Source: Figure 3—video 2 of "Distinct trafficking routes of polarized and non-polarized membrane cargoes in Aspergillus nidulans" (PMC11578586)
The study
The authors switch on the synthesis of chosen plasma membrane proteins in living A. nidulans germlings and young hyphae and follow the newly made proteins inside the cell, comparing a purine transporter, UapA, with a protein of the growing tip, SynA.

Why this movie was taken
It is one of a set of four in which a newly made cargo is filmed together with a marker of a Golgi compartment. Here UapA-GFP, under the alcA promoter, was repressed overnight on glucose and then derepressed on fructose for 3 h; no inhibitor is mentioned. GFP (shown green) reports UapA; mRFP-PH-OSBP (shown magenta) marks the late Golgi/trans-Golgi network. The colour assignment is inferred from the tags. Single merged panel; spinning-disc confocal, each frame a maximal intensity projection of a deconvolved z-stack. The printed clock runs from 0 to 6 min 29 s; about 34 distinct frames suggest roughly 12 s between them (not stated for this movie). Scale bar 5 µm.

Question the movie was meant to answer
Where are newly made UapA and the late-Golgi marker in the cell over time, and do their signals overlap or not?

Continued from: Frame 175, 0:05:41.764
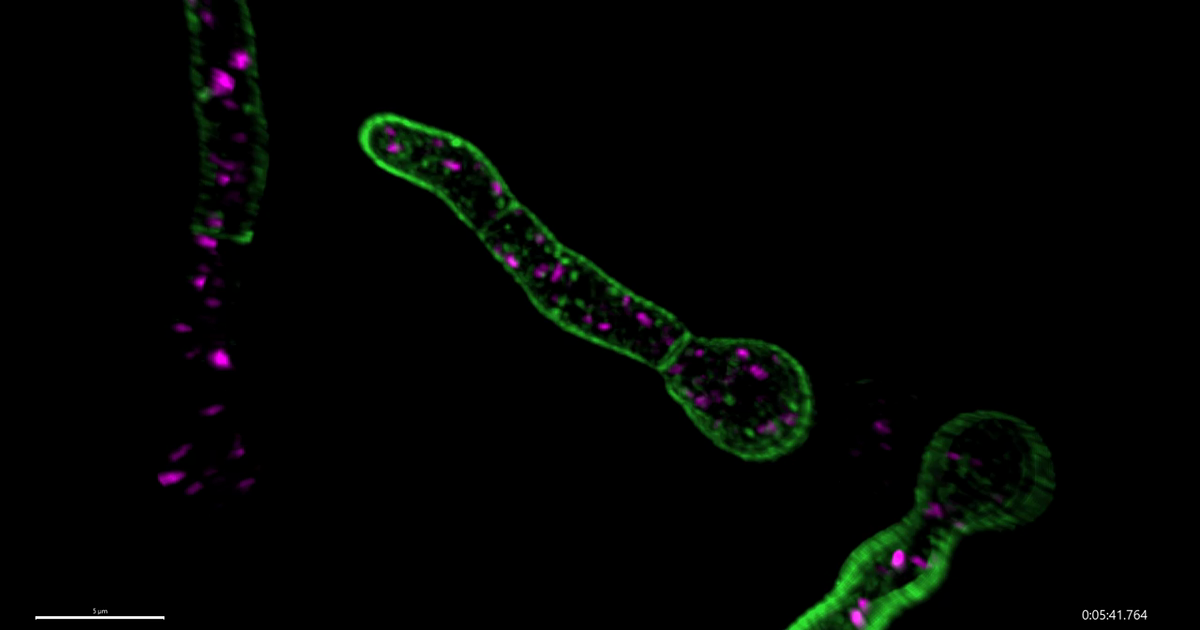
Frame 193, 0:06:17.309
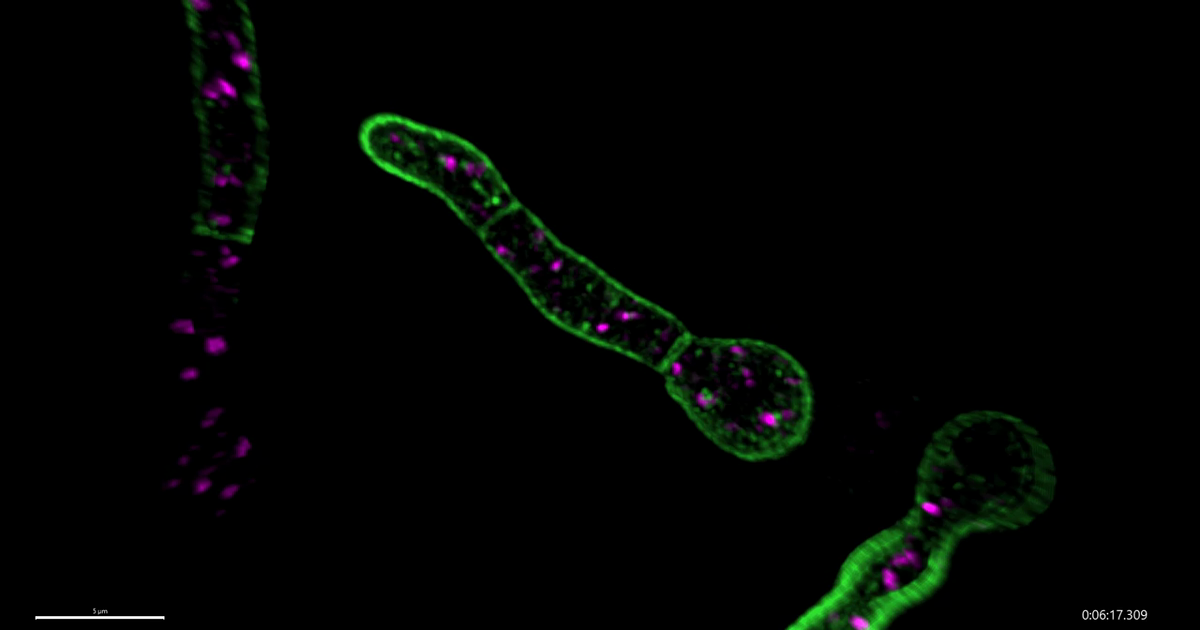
The germ tube is now very probably building a septum. The UapA line, partly crowded by nearby spots at 5:53, is clear at 6:05 and by 6:17 is a firm line joining both flanks, brighter than before and still at the same site about 6 µm behind the apex. This strengthens septation over ER alignment, with UapA marking the membrane of the new cross-wall. A projection cannot show whether the central pore region is still open.

Between this line and the apex, a small UapA signal touches a late-Golgi body at 5:53, then becomes a large bright patch beside it at 6:05, with a pale edge where they meet. By 6:17 the UapA has broken into smaller spots toward the septum, while PH-OSBP remains in separate bodies. This is another short contact, compatible with apposition or brief transfer, without lasting filling of the cisterna.

In the upper hypha, a large Golgi body resolves into two pieces by 6:17, and two conidial bodies in the central germling brighten, one with UapA against its edge.

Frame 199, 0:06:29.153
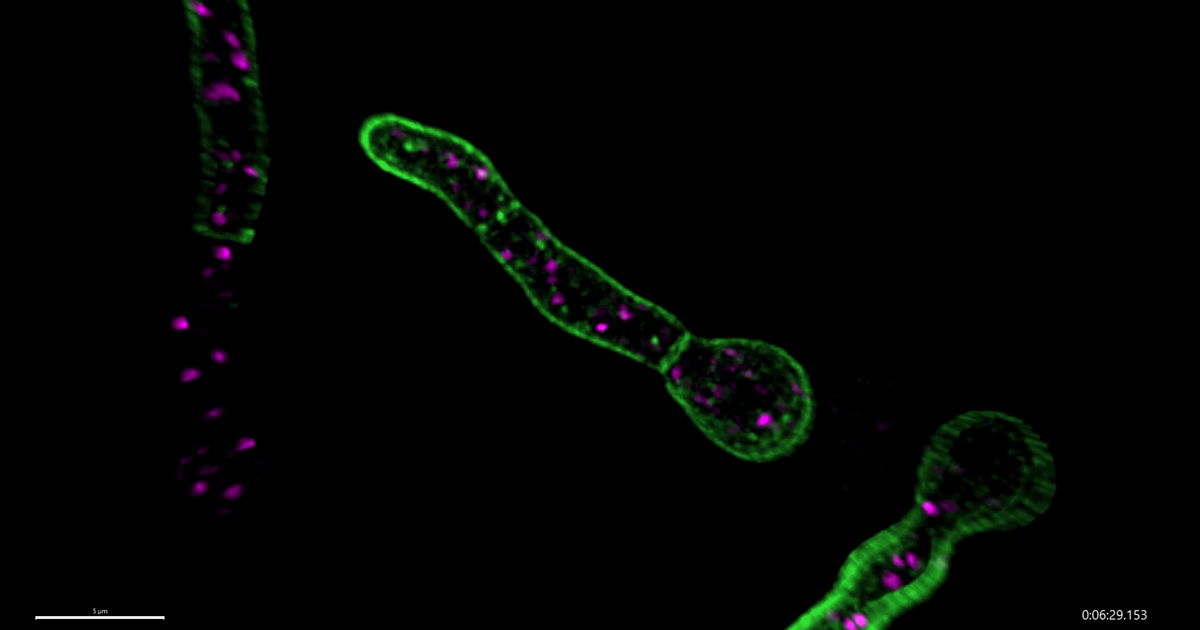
The new cross-wall looks beaded in this last frame rather than lost: UapA lies in bright points at both flanks and in a spot between them, all along the line that has held its place, and the total UapA there is the highest yet. The middle spot could be a UapA carrier or one of the fragments seen beside the line 12 s earlier, lying on the septum or passing above it. Part of the change may also come from slightly different sampling in depth. Early septation remains very probable, but a projection cannot tell a closed wall from an open ring.

Behind the apex, the large UapA body is gone and a compact one sits nearer the tip, beside only faint PH-OSBP. Near the upper flank, a late-Golgi body now has a pale centre, so brief UapA passage or superposition remains possible. The conidial Golgi body with UapA at its edge has faded, and the two pieces in the upper hypha now form one broad body, so that was probably not lasting fission.

Over 6.5 min, UapA and the late Golgi mostly stay separate, with contacts lasting up to about a minute. This fits delivery largely outside PH-OSBP-rich cisternae, but does not exclude fast transit.

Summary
Newly made UapA enters the ER, is packed into carriers and must reach the plasma membrane. The late Golgi marked by PH-OSBP is a scattered set of cisternae that remodel continually. By 0:00, after 3 h of derepression, UapA already lined the central germling, its apex and the septum at its neck, while fainter spots and mesh remained inside. Over 6.5 min this surface pool changed little, but both internal populations rearranged within tens of seconds. Golgi bodies brightened and faded, consistent with cisternal maturation, even in the hyphal compartment without detectable UapA.

UapA gathered repeatedly behind the germling apex. Two compact bodies sharpened by 1:34 and dispersed by 2:09, and clusters returned around 2:44, 3:43 and 6:05. Their identity is unknown. About 6 µm behind the apex, UapA points on the flanks were joined by a very faint line from 0:35. The line stayed in place, strengthened about threefold by the end, and spanned the tube in many frames after 2:33. Early septation is very probable; closure was not shown.

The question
The movie answers this largely, but not fully. UapA lies mainly at the plasma membrane and septa, with smaller internal spots; PH-OSBP marks separate cytoplasmic bodies. In the central germling about 16% of Golgi bodies sit on bright UapA signal, against 10% at displaced positions. In the companion film of SynA with the same marker, 50-65% do, so real overlap would be seen. The clearest separation is at 1:34, when two bright UapA bodies lie near a late-Golgi body that gains no obvious UapA. Contacts are more frequent from 2:33 to 4:43 and last up to about a minute. The strongest is the apical pair, joined at 3:55-4:07, merged at 4:19 and apart by 4:54.

This fits delivery largely outside PH-OSBP-rich cisternae, in line with earlier work in which UapA reached the membrane without key Golgi proteins [PMC7432044]. However, projections can hide separation in depth, 12 s sampling can miss fast transit, much UapA had arrived before filming, and no spot was followed to the membrane.

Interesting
1. UapA clusters recur behind the apex and disperse within about a minute. They could be ER-exit or early secretory carriers, or endosomes recycling surface UapA. Recurrence is clear; identity is not. New UapA does not need RabA/RabB endosomes to arrive [PMC7432044], but retrieved UapA could still enter them. Co-imaging with an ER-exit marker (Sec13 or Sec24), an early-Golgi marker (SedV) and a RabB-positive endosome marker, plus blocking endocytosis, would separate these.

2. The germling seems to septate about 6 µm behind an apex that advanced less than 0.1 µm in 6.5 min. In the companion film of UapA with SedV, UapA marks a forming septum the same way, from flank points at 0:36 to a full bright line by 4:30; here the line gains UapA more slowly. I am fairly confident of septation, and unsure of any link to growth: in *Neurospora*, septation does not slow the tip [PMC4011870], so imaging stress or an unrelated pause could explain it. Longer filming with labelled actomyosin ring and nuclei, and low-light growth controls, would test both.

3. Adjoining hyphal compartments differ sharply in UapA, below 3% in one relative to the other, yet both contain active Golgi. The difference is certain; unequal induction, an older or damaged compartment, or limited exchange through the septal pore could explain it. Test with an alcA-driven cytosolic reporter, UapA transcript imaging and a viability dye.

